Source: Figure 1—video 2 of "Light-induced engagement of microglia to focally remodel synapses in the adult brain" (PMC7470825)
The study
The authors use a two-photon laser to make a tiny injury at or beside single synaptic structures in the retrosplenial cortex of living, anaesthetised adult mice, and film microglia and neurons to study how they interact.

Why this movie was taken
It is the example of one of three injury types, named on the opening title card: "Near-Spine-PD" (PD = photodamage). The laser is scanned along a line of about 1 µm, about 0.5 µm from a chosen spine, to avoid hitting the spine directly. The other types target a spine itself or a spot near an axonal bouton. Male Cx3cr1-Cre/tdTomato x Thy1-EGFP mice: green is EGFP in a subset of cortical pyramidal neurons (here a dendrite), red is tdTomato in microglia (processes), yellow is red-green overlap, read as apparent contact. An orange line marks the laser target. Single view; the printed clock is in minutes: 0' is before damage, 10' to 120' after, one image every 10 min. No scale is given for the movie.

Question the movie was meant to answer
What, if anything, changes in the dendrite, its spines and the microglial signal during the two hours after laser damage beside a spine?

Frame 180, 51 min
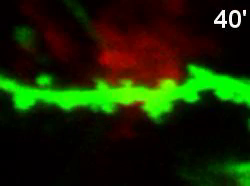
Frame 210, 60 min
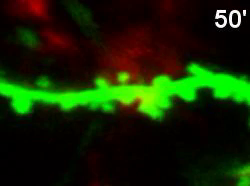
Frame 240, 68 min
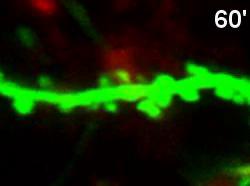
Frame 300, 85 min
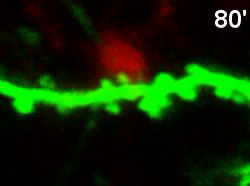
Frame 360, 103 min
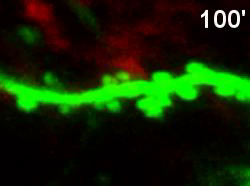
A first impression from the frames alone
A thin protrusion appears on bare shaft beside the lesion, is tallest beside the microglial bulb, then goes. Seen: the shaft is bare here at 0'. A trace is present at 50', a distinct protrusion at 60', a fainter one at 70', a thin filament along the bulb's edge at 80' and a low blur at 90'. It is no longer distinct at 100' and the shaft is bare at 120'. Known: microglial contact can precede filopodia in cultured hippocampal slices and young cortex. Inference: injury or microglia may trigger a short-lived filopodium on an adult dendrite. It first appears as the first microglial wave recedes, so a delayed effect fits as well as a direct one. Passage through the focal plane is the main alternative.

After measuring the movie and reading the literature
Short-lived sprout on a dendrite beside laser injury
In one movie, after a tiny laser injury beside a dendritic spine in an adult mouse, a faint bump about a micrometre tall or less stood on a previously bare stretch of the dendrite from about 50 to 90 minutes and then vanished, probably one example of the short-lived spine gain and loss that the paper already measures.

One dendrite, one event. The tests that would decide it, adjacent optical sections and an undamaged baseline, are not available, and no other movie of the five opened repeats it exactly.

The shaft is bare between the near spine and the rounded spine before damage. After alignment, a separate green bump is clear there in 5 of 13 images, 50' to 90', brightest at 60'. Its prominence is 21-50 grey levels then and at most 6 in the other eight; a hazy 40' image leaves onset uncertain by one step. Its height is 8, 10, 8, 15 and 9 pixels, about 0.6-1.1 µm on the Fig 1D1 bar, or a third less if the orange line is exactly 1 µm. So the description is right, including greatest height at 80' along the microglial bulb. Red bleed-through is too weak to make it.

The simplest account is a short-lived new spine or stubby filopodium. The base lies 1.2-1.9 µm from the laser line, near where the paper finds new spines, and baseline turnover is almost nil. The chief rival is an existing spine above or below the shaft coming into view. Background neurites, a crude focus check, cut both ways. At 20' they match 60'-90', and at 110' they match 50', yet 20' and 110' have no bump. But two of four background structures covary with it, and the background changes sharply between 90' and 100', just when it is lost. The loss may therefore be partly focus.

Microglial causation is untested. Red covers the site from 10', 30-40 min before the bump, and is low when the bump is brightest. The second bulb beside the tallest form is a single coincidence. Thin lines leave the shaft at 80' in videos 4 and 5, about 5 µm from the target; no clear case was seen in two depleted movies. These numbers cannot be compared.

The paper reports the general phenomenon: spine gain and loss after near-spine damage, reduced by depletion. Its figure of this movie omits 60'-90' and marks a gain on the opposite side of the shaft at 50'. Its filopodia are head or bouton outgrowths, but a protrusion over 0.4 µm would count as a gained spine. Shaft filopodia at microglial contacts are known in young cortex and slice culture. This is one faint, unreplicated, probable case of a known kind. The useful check is to score shaft and head protrusions separately in the original stacks, with and without microglia.

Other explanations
1. Existing spine on the upper or lower face of the shaft rotating or moving into view (about 28%). For: the two background correlations and the 90'-100' break above; the dendrite drifts by up to 6 px. Against: 20' and 110' have similar backgrounds to bump images but no bump. 2. Passing axon or other neurite (about 8%). For: Thy1-EGFP neurites cross the field, one running from upper left towards this region, and the 80' form is thread-like. Against: no continuation beyond the tip seen; base stays in place over five images. 3. Bleed-through, compression or display artefact (about 4%). Against: checks. If it is real growth, the trigger cannot be assigned: direct microglial contact, a delayed injury effect and chance are not separable with one event, although the reported near-zero baseline turnover makes chance less likely.

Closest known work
Nearest: PMC7470825 (source, opened): same preparation, microglia-dependent spine gain and loss near damage. Left as new: only that this unmarked bump is on the shaft, which is not a separate class there. PMC5007295 (Miyamoto 2016, passages opened): microglial contact with dendrites is followed by filopodia, median latency 3 min, about 75% gone within 60 min, only at P8-P10. Same: shaft origin, short life. Differs: developmental, no injury, latency of minutes rather than 30-40 min. PMC5964317 (Weinhard 2018, passages opened): hippocampal slice cultures, 4 shaft against 13 spine-head filopodia at microglial contacts. Same: shaft filopodia at contacts. Differs: developing tissue in culture. PMC9946443 (2023, passages opened): adult hippocampus in vivo, spine formation on shaft segments after microglial contact. Differs: two-day interval, no lesion.

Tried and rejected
Bleed-through and compression as main cause: rejected. Focus change as sole cause: argued against for the onset, not excluded for the loss, and two background structures covary with the bump. Link to microglia: not supported in brightness (red 59 at 60', 111 at 30'), although it is tallest at 80' when the bulb is bright. Shaft-flank kymographs covered main and videos 1, 4, 5 and depleted Fig 3 video 2; depleted Fig 3 video 1 was judged by eye only, and no bump frequency was measured on undamaged shaft. Searches on adult dendrite injury and adult filopodia gave no report of shaft filopodia at a microlesion; short title lists cannot exclude one.

